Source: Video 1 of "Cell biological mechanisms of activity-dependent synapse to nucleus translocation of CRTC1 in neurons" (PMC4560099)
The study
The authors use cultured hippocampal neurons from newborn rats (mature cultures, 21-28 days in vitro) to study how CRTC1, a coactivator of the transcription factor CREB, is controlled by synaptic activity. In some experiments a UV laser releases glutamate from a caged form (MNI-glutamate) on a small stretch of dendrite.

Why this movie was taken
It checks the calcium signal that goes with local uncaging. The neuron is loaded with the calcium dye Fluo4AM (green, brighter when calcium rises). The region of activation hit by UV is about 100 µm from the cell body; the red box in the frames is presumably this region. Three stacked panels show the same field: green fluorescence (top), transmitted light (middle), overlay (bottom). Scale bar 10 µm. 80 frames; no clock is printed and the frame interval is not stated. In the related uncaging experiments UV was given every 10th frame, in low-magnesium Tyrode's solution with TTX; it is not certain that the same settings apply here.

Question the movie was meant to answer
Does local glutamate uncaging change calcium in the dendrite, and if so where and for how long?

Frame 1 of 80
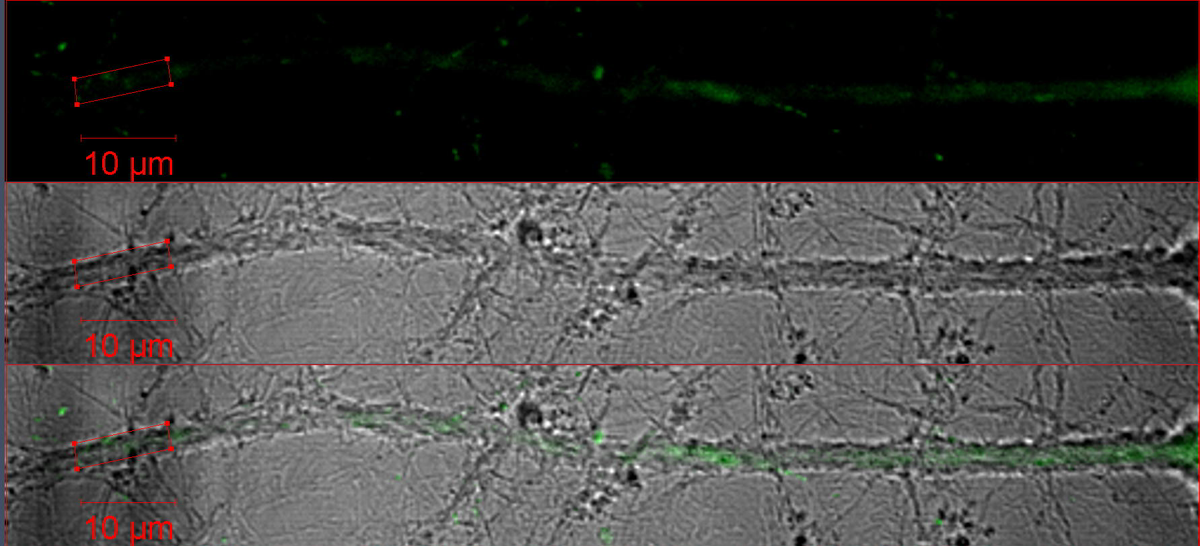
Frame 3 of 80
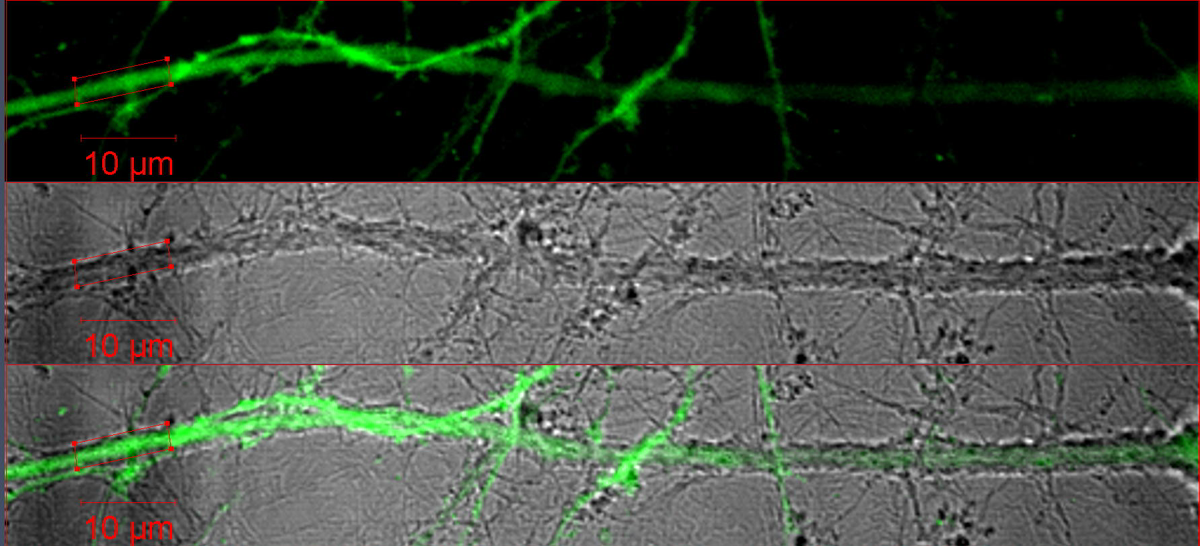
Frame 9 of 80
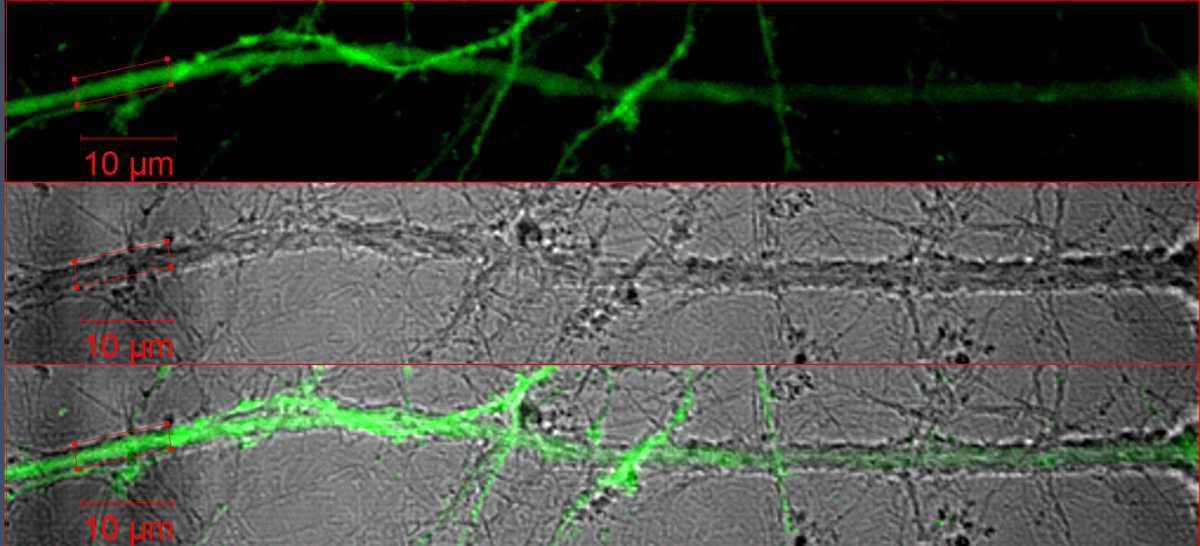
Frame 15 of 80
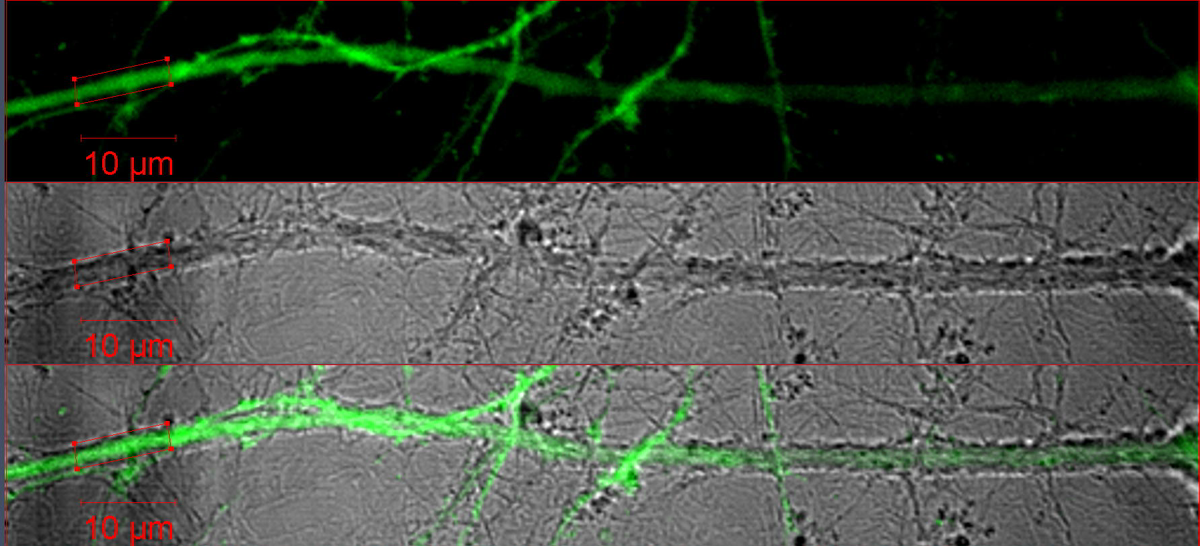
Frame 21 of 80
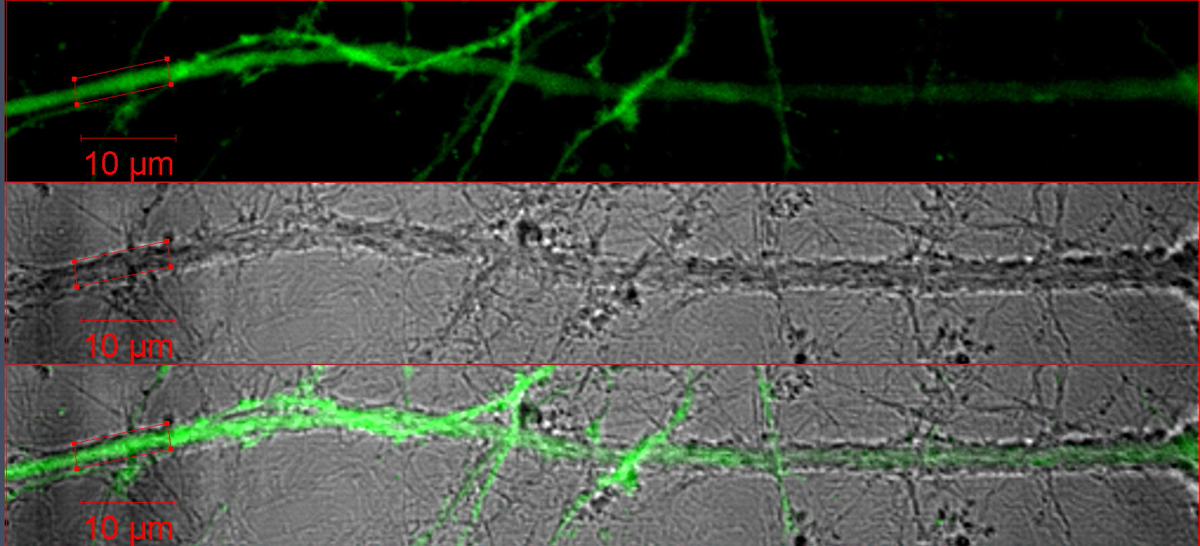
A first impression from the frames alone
The first pulse moves the distal dendrite and its neighbours to a raised Fluo4 level that never returns to rest. Seen: the box and adjoining shaft are among the faintest parts at frame 1, fill at frame 3, and stay far above that level at every later low point, including frame 80. Later pulses ride on this raised floor. Known: pumps and exchangers normally restore dendritic calcium, and pulses spaced closer than the clearance time would sum. Inference: the interval may simply be too short, or the first load may have started a persistent state (sustained depolarization, lingering glutamate, store release, overloaded extrusion). The raised level extends well beyond the box and into crossing neurites, so a dye photoproduct confined to the box is not enough to explain it. Lasting calcium could keep calcineurin, and so CRTC1 release, active between pulses.

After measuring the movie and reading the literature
Pulses arrive before dendritic calcium signal recovers
In this one film the dendrite's calcium-dye signal never returns to its starting level after the first glutamate pulse, but the next pulse comes about 3.8 seconds later while the signal is still falling, so the film cannot tell slow recovery from a lasting raised state.

The cause of the raised floor cannot be settled here. The tests needed, a long recovery after one pulse and a Fluo4 recording with UV but no caged glutamate, are absent from the only movie, and the pulses never pause.

The observation itself holds. In this one field, the lowest trough after the first pulse stays above 15% of the first peak's excess in 123 of 126 tiles and above 30% in 100. Box shaft goes from 7.5 to 134 grey levels at frame 3, falls to 72 at frame 8 and is 80 at frame 80. Drift, frozen frames and wide detector saturation do not explain it. But frame 1 is black-clipped: nearly half of responding pixels are at zero or one. The movie's first rise is thousands of percent where the paper's mean is about 60%, so the contrast with rest is exaggerated.

Pulses come every six frames, about 3.8 s. In 118 of 126 tiles the signal is still falling at the first trough. The simplest reading, about even odds, is that decay is merely cut short. Two measurements weigh against it. The paper's mean trace (n=7), read by eye, bends toward a residual that is 70-75% of its trough. And if the dye is close to its ceiling, as flat peaks and shrinking jumps suggest, correcting for this makes the shaft floor look more settled. A slow or lasting calcium component is therefore a serious rival, at about 35%; its mechanism is untested.

Processes differ. Shaft 34-43 µm beyond the box keeps losing about half its excess every cycle. Four of five neurite regions lose at least half of their recovery by the last cycle, and a spur beside the box never recovers and steps down at later pulses. This is not a rule for thin neurites: one kept recovering, and box shaft weakened too. A saturated, bleaching dye or UV injury could give the same pattern.

The floor is already in print as a graph. Supplementary Figure S4E shows later troughs of about 17-24% that never reach zero; the text stresses instead that calcium rapidly dissipated. Only the branch differences go unmentioned in what I read. The idea that calcineurin stays active between pulses is untested, and the CRTC1 experiments spaced pulses by roughly 100 s, so this floor should not be carried over to them.

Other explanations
1. A lasting or very slow calcium component after pulse 1 (depolarization, residual glutamate, stores, slow extrusion): about 35%. For: the group residual appears at once and does not build up; saturation-corrected shaft decays; a tonic term lowers BIC by 20 in 2 of 11 regions and by 5 in the box. Against: tonic term gives no clear gain in the other 8 of 11; raw signal still falling in 118 of 126 tiles. Its cause is untested.
2. Recovery slowing with pulse number, as a description added to either cause: slowing decay was preferred in 7 of 11 regions (decay time +3 to +12% per pulse in six, +5% in shaft near soma); one (x660-740) preferred speeding up; x490-580 shaft and two others did not (a check and its parameters; some at bounds). Wait: x850-1000 was neutral and the spur was unfit by it. Dye saturation with larger loads can mimic this.
3. UV photoproduct or UV injury: about 8%. Against photoproduct: response extends some 64 µm from the box and decays; the spur steps down as bleaching would. Injury not excluded.
4. Display clipping alone: about 5% as sole cause; certain contributor.
5. Drift or focus: about 2%.

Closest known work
PMC4560099 (opened): nearest; the same experiment with the same raised floor in the n=7 trace. What is left as new is only the branch-to-branch difference.
PMC6592955 (passages opened): repeated spine uncaging every 2 s, modelled calcium decay 100 ms and responses falling with repetition, perhaps by NMDA-receptor desensitization. Same: shrinking responses; differs: single spines, no lasting floor described in passages read.
PMC3429100 (passages opened): glutamate plateaus merge into a continuous depolarized state above about 1 Hz, with calcium along the branch. Differs: slice, voltage, faster pulses.
PMC9718353 (passages opened): high-affinity dyes may saturate or distort synaptic calcium signals; supports the dye caveat.
PMC11816953 (passages opened): plateau-type calcium with bath NMDA. PMC12502544 (abstract only): persistent high calcium in beaded dendrites.
Nine searches (14-16, 18, 19, 22-25) found no branch-by-branch loss of recovery during repeated one-photon uncaging; that does not prove absence.

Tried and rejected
Rejected as main causes: drift, frozen frames, wide detector saturation; simple linear summation (predicts climbing peaks). The frame-39 step of 7% is in transmitted light. Came out against my first reading: group residual of 70-75% of the trough; saturation-corrected decays looking settled; tonic term favoured in 2 of 11 regions; box asymptote 43+/-6 and left-shaft 18+/-6 above rest, though a different bootstrap fit left the latter unsettled; a thin neurite that keeps recovering. Late-cycle asymptotes hit bounds. Saturation-model parameters are weakly identified, several at bounds. S4E values read by eye. My earlier distance of 25-30 µm for the recovering shaft was wrong; from the scale bar it is about 34-43 µm.

